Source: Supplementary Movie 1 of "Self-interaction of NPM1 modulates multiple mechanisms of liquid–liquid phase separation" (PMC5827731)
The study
The authors work in the test tube with purified recombinant proteins, with no cells. They mix NPM1, full length or truncated, with partners such as SURF6-N (residues 1-182 of the nucleolar protein SURF6), and study liquid-liquid phase separation, in which proteins separate into a dense and a dilute phase.

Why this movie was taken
It is the full-length (wild-type) NPM1 case in a set of three; Movies 2 and 3 use truncated NPM1. The sample is 20 µM NPM1 plus 20 µM SURF6-N in 10 mM Tris, 150 mM NaCl, 2 mM DTT, pH 7.5, in a coated chambered slide. The single grey channel is SURF6-N labelled with AlexaFluor 647, so brighter means more labelled SURF6-N; NPM1 is not shown. The bright bodies are droplets. Spinning-disk confocal, 63x oil objective, one panel, 251 frames. The printed clock runs from 00:00 to 04:10, apparently minutes:seconds, so about 1 s per frame. Scale bar 10 µm.

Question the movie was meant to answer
How do the droplets behave over time, individually and when near one another?

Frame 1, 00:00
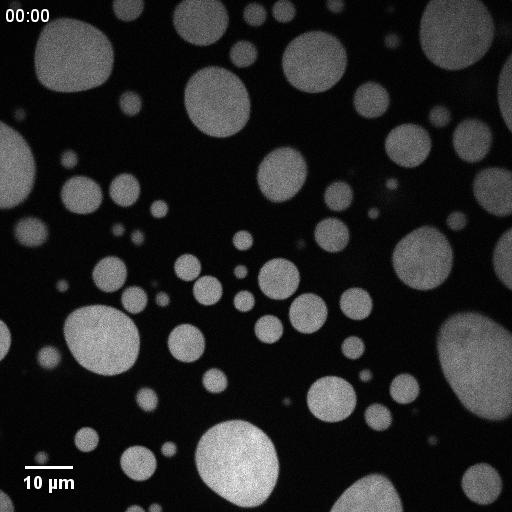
NPM1 and SURF6-N have already condensed into a dense phase: labelled SURF6-N is concentrated in droplets roughly 2 to 20 µm across, and the dilute phase between them is nearly dark. Other work shows that NPM1 is a pentamer whose disordered acidic tracts bind arginine-rich motifs in partners such as SURF6-N. Because each molecule offers several weak binding sites, the two crosslink into a network that can still rearrange, a model for the liquid-like granular component of the nucleolus, where ribosomal subunits assemble. NPM1 is unlabelled here, so its presence in the droplets is inferred.

SURF6-N fills each droplet evenly, with no shell or internal compartment resolved. Most small droplets are round, as surface tension would make them, but several large ones are egg-shaped or have flattened sides. They may be still relaxing after earlier fusions, or held out of shape by contact with the slide; one frame cannot tell. Differences in brightness between droplets partly follow position and focus, so they need not mean different composition.

Some neighbours sit very close, including a central pair still separated by a thin dark gap. The movie will test whether such droplets merge and how fast they round up, which depends on surface tension and viscosity.

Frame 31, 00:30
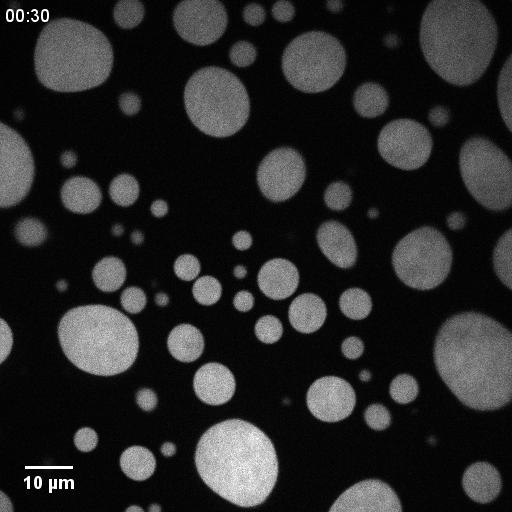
The droplets are fusing and flowing back toward rounder shapes, as expected of a liquid whose NPM1-SURF6-N bonds keep breaking and reforming. Droplets settling from the solution above supply many of the partners: faint hazes of SURF6-N sharpen into droplets that then join resting ones. One joins the 9 µm upper-right droplet at 00:09, and the product is round again by 00:14. Two reach the large droplet at the top right, at about 00:19 and 00:24, and another turns a 7 µm mid-right droplet into an ellipse at 00:29. A lower-centre droplet widens from 5 to 9 µm between 00:28 and 00:30 with only a faint halo beforehand, so it probably absorbed a large droplet landing on top of it; unchanged neighbours argue against a focus shift.

Resting neighbours fuse too. Two near the right edge join through a neck at 00:14, leaving a body still elongated at 00:30.

Proximity alone is not enough: the central pair keeps its gap of just over 1 µm. Both earlier explanations for irregular shapes find support: the large lower-right droplet rounds up, while the flat-sided upper-left one barely changes, probably held by surface contact.

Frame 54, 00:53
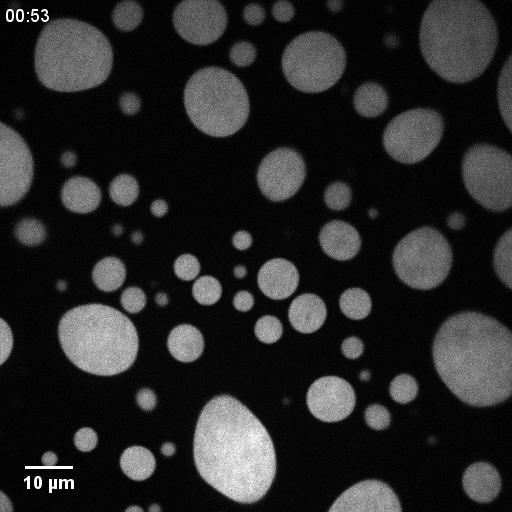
Surface tension is pulling newly joined droplets into single bodies within seconds. The recently swollen 9 µm lower-centre droplet shifts about 2 µm toward its large neighbour from 00:30 to 00:47, elongating slightly, and the gap falls from nearly 4 µm to under 1 µm. The two join through a neck at 00:48, and by 00:53 the far end has drawn in at nearly 1 µm/s, leaving an egg shape. A resting droplet can therefore reach a neighbour by shifting as a body. Material that landed on it may have set it moving, since undisturbed neighbours stay put.

Fusion also explains the upper-right droplet, which absorbs its 4 µm resting neighbour at 00:46 and becomes egg-shaped. It is still an egg at 00:53, although the same droplet rounded within about 5 s of absorbing a newcomer at 00:09, so attachment of the second partner to the slide may be slowing the flow. The mid-right ellipse rounds up by 00:34, whereas the larger body at the right edge, also formed from two resting droplets, takes longer.

A small droplet entering the focal plane near the lower left supports settling. Unfused small droplets narrow by only about 2%, too little to test for ripening. The central pair stays apart.

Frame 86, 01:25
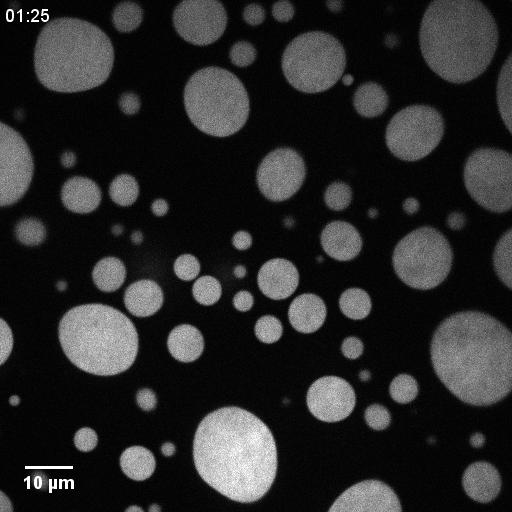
Settling and fusion are still feeding the resting droplets. Next to the large lower-left droplet, a haze of SURF6-N appears from about 01:09 over a 3 µm droplet beside a 5 µm one. At 01:18 the two become a two-lobed body whose larger lobe lies over the former 3 µm droplet, and a second later a single oval 8 µm body, rounder by 01:25. If roughly spherical, the two resting droplets hold only about a third of its volume, so most material probably came from the droplet above, which bridged them as it landed.

The lower-centre egg shortens quickly until about 00:58, then changes little, ending near 20 by 17 µm; surface contact may hold its remaining asymmetry. The upper-right egg, though smaller, relaxes more slowly and is still not round, so size alone does not set the pace.

Several 2-3 µm droplets enter the focal plane. One of about 4 µm at lower left blurs between 01:12 and 01:14, shifting only one or two micrometres, and then stays put, so it probably sank slightly and attached to the slide. The central pair and the new 8 µm droplet still do not merge with close neighbours, so near-contact alone remains insufficient.

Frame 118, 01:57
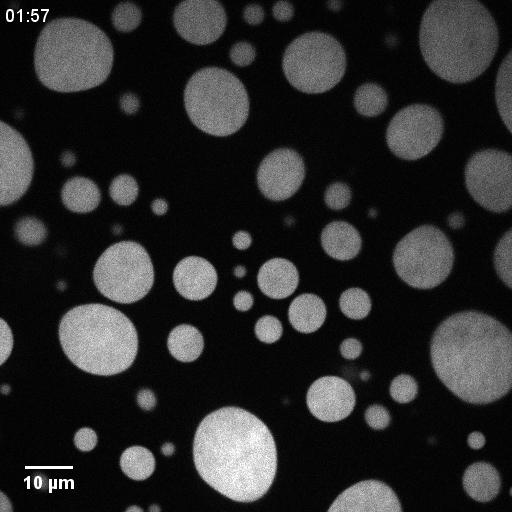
A settling droplet now bridges resting ones. Beside the recently formed 8 µm droplet and its 7 µm neighbour, a haze of SURF6-N condenses into a droplet that widens in the focal plane from about 5 µm at 01:34 to 6.5 µm at 01:43. All three still look separate, until the newcomer joins the 8 µm droplet at 01:44 and the 7 µm one a second later. The triangular body is nearly round and 12-13 µm across by 01:57. If roughly spherical, it holds nearly twice the volume their visible widths suggest, so much of the newcomer was probably still above the plane. Its continued sinking may have closed the contact, or a last film of dilute phase may have had to drain.

A nearby pair of 5-6 µm droplets, with haze beside it from 01:27, is joined in a pear shape at 01:30 and round by 01:36. The 9 µm product holds about twice what the pair should, so material from above probably swelled one partner into contact.

A large droplet on the right absorbs a small neighbour at 01:35, leaving a pointed tip that smooths by 01:46. These bodies of 9-13 µm lose most of their distortion within 5-10 s, consistent with viscous flow driven by surface tension. The central pair remains separate.

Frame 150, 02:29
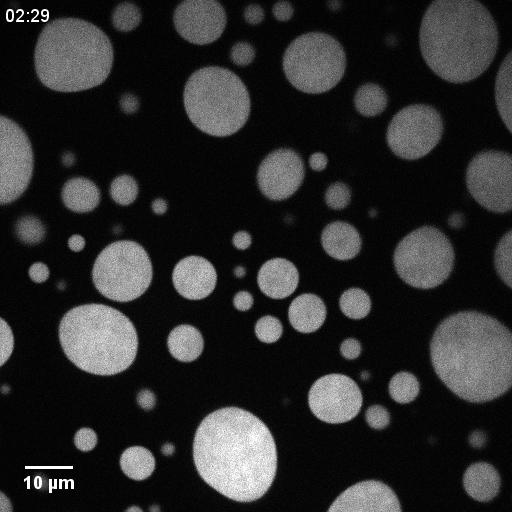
Droplets keep settling, and newcomers now show two states: hovering, then fixed. Three of about 3-4 µm sharpen from faint haze into discrete bodies over roughly 10-20 s: two near the left-centre droplets and one beside the 10 µm upper-central droplet. All remain unfused at 02:29, jittering by roughly 0.4 µm each second, as Brownian motion would move free droplets of this size near a surface. Long-resting droplets move about twenty times less, so they are probably attached to the slide.

A sharp small droplet at lower right shows the switch: between 02:05 and 02:07 it loses about a third of its brightness and stops jittering. It probably attached and flattened, dropping partly below the focal plane.

Other arrivals hit resting droplets. The haze beside the 10 µm lower-centre droplet is gone at 02:00, when that droplet widens to an oval of about 11 µm, probably because it absorbed the material; previously still, it then creeps about 1 µm by 02:29. A faint small droplet reaches the large left-edge droplet, which has a pointed tip at 02:08 and a smooth outline by 02:13.

The central pair remains separate. Undisturbed small droplets narrow slightly, so visible growth still comes only from captured material.

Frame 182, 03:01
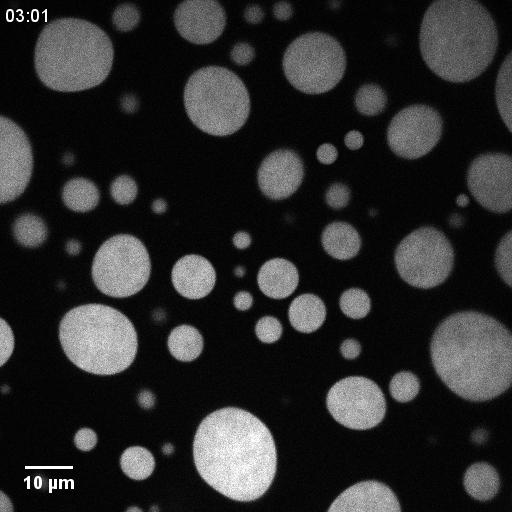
The three recent newcomers keep jittering and meet different fates, so landing beside a neighbour does not commit a droplet to fusion. One left-centre newcomer wanders to the blurred 6 µm droplet beside it, which becomes oval at 02:41 as the newcomer disappears and is round, about 7 µm across, by 02:50; the two probably fused. The second loses about a third of its brightness and stops jittering between 02:46 and 02:48, so it probably attached to the slide after hovering for over half a minute. The third wanders off from its 10 µm neighbour, widening the gap from about 1.7 to 3.6 µm, with no sign of long-range attraction, while a similar newcomer settles nearby.

The 11 µm lower-centre droplet fuses with its 5 µm neighbour at 02:43, although a gap of about 1.5 µm was visible a second earlier, so they probably touched out of plane. The tapered body is blunt by 02:50. Its centre moves about 4 µm toward the smaller partner, far more than pooling of visible sizes predicts, so that partner may have been anchored or larger out of plane.

The left-centre droplet grows a pointed top at 02:40, probably after absorbing the faint droplet above it. The central pair still stays apart.

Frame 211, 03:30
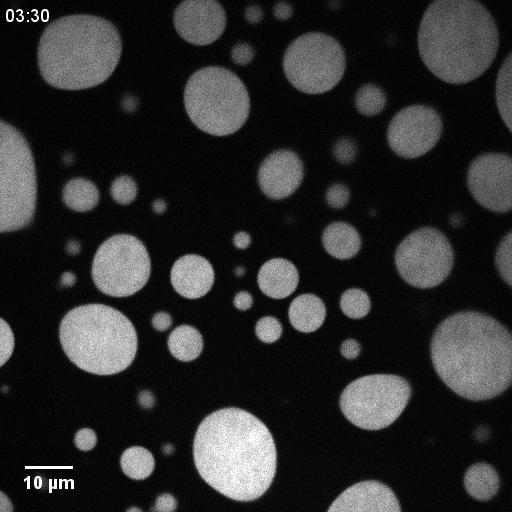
Contact still sets when droplets fuse, while attachment to the slide seems to set how freely the product rounds up. The upper-left droplet joins its resting 6 µm neighbour through a neck at 03:11, still has a blunt corner at 03:16 and ends oval. The left-edge droplet takes in its blurred 7 µm resting neighbour from 03:14, and its tail is still blunting at 03:30. By contrast, the top droplet absorbs a small newcomer, showing a pointed tip at 03:25 that is gone by 03:30; the smaller distortion also helps.

The 12 µm lower-right droplet creeps about 1 µm toward its stationary 6 µm neighbour and fuses at 03:28. Its long axis shortens only about 0.3 µm meanwhile, so it slides as a body rather than reaching across by changing shape. A gap of just over 1 µm remains in the plane one second earlier, so the two probably touched out of plane.

The newcomer that wandered from its 10 µm neighbour suddenly dims and stops jittering at 03:05, and its companion dims at 03:15. Two seconds later they are one blurred elongated body, which rounds to about 5 µm, matching their combined volume, so attached droplets still fuse. The central pair remains separate.

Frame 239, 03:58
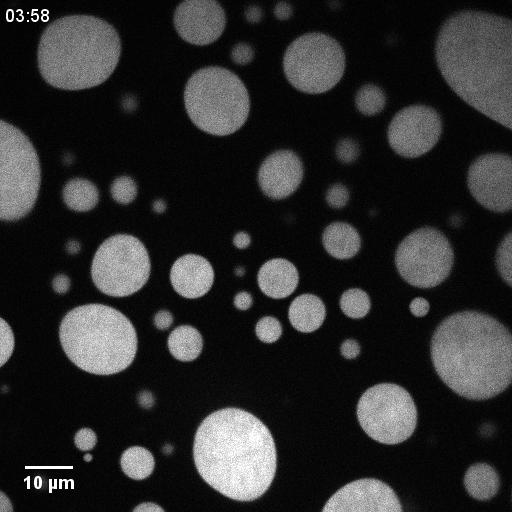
Surface tension keeps rounding the fused bodies, and the largest is slowest. The fused lower-right droplet goes from egg-shaped to nearly round, 12-13 µm across, by about 03:36. The much larger upper-right droplet merges with its right-edge neighbour at 03:45. Its near flank is still concave at 03:49 and straightens by about 03:55, while its far side retracts about 3 µm by 03:58 without the body becoming round. Size should slow a viscous liquid in this way, but slide contact may add to it, since both partners had long been at rest. The left-edge droplet loses its tail, so slide contact did not hold that distortion permanently.

While rounding, the lower-right droplet is carried toward its former partner, and it then slides on by about 2-3 µm in 22 s in another direction. It therefore seems loosely attached, whereas undisturbed droplets around it stay fixed.

Settling continues: a 4 µm droplet sharpens from haze by 03:44, close to a 12 µm neighbour, and hovers there with a jitter of about a quarter of a micrometre per second. A 2 µm newcomer at lower left also jitters, probably by Brownian motion, without fusing. The central pair remains separate.

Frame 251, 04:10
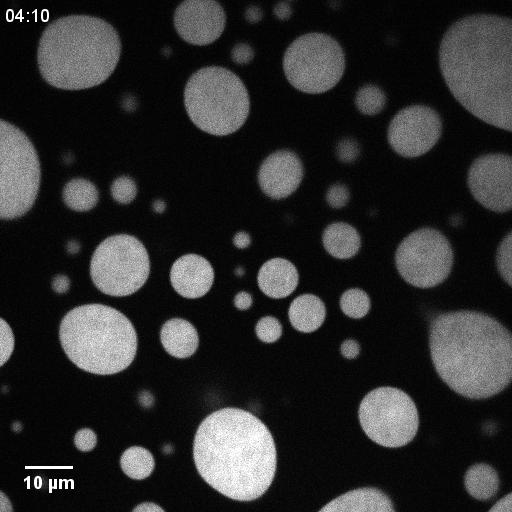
The droplets stay liquid to the end of the movie, with no sign of hardening over four minutes. At lower left, the jittering 2 µm newcomer dims, then joins its roughly 4.5 µm neighbour at 04:04 as a small pointed tip, which surface tension smooths within a second or two. At 04:09 a 3-4 µm droplet and its 7 µm neighbour join as a teardrop, which a second later is a slightly oval 8 µm body. It has shifted about 1.6 µm toward the smaller partner, about twice what the visible sizes predict. As with the earlier lower-centre fusion, the small partner was probably anchored to the slide or larger out of plane. The much larger upper-right body is still retracting by nearly 1 µm and has not rounded.

The 4 µm droplet that sharpened by 03:44 loses over half its brightness within about 2 s from 04:00 and stops jittering, probably attaching to the slide and flattening below focus. At 04:10 it is gone and the large droplet beside it has a hazy point toward its position, so they probably fused near the slide. New haze above the lower-centre droplet suggests settling continues. The central pair never merges: being close does not ensure contact.

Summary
SURF6-N is concentrated in droplets throughout. Other work shows that multivalent NPM1-SURF6-N bonds hold such a phase together [PMC4786410, PMC6265330]; NPM1 is not visible here. The droplets behave as a viscous liquid: they fuse, then surface tension pulls the product toward a rounder shape. Newcomers sharpen from haze throughout, from 00:09 onward joining resting droplets, so settling from above supplies many partners. The lower-centre droplet and its large neighbour fuse at 00:48, left-centre droplets merge at 01:44-01:45, and fusion continues to 04:10. Bodies of roughly 8-13 µm mostly relax within 5-10 s. The upper-right body fuses at 03:45 and is still retracting at 04:10, consistent with slower relaxation at larger size or with slide contact. Unfused newcomers often hover and jitter for 17-50 s, then dim suddenly and stop moving, probably because they attach to the slide. Most resting droplets hardly move. The central pair, separated by 1.2-1.5 µm in this plane, never met. Some large droplets stayed egg-shaped, probably held by slide contact.

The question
Individually, most droplets stay uniform in SURF6-N and fixed in place; newcomers arrive, hover, attach or fuse. Neighbours that meet fuse and relax, as seen in 00:30-00:53, 01:36-01:57, 03:25-03:58 and 03:44-04:10. Closeness in the plane does not predict fusion: the central pair never merges, one newcomer wandered off after 02:29, yet other pairs fuse within a second of showing a gap of over 1 µm, probably touching out of plane. The movie therefore clearly shows liquid-like fusion for wild-type NPM1 over four minutes. It answers how fast only in part: freely rounding bodies of 8-18 µm relax with time constants of about 1-4 s, which reflects the ratio of viscosity to surface tension but gives neither alone. It cannot show what truncating NPM1 changes.

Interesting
1. The upper-right droplet rounds with a time constant of about 1.4 s after absorbing a newcomer at 00:09, but about 10 s after absorbing a resting neighbour at 00:46, at nearly the same size. The lower-centre egg barely changes from 01:25 to 04:10. The dense phase may be pinned where it wets the slide, rather than hardened. I am fairly confident; z-stacks, different coatings and FRAP would test it.

2. Undisturbed small droplets narrow steadily, for example from 8.1 to 6.9 µm on the left and from 5.5 to 4.3 µm near the top, while the larger of the central pair stays near 8.5 µm and large resting droplets brighten by about a fifth. Similar-sized droplets shrink differently by location, which favours focus drift, tilt or flattening over ripening. Confidence in ripening is low; measuring volumes in z-stacks with focus lock would separate these.

3. The lower-right droplet (the former lower-centre one) is still for two minutes, starts creeping after absorbing material at 02:00, and is carried about 4 µm toward its partner in the fusions at 02:43 and 03:28, sliding on afterwards. Fusion may loosen droplets from the slide, letting one merger lead to another. Confidence is low to moderate; tracking many droplets before and after fusion, on sticky and non-sticky coatings, would test it.

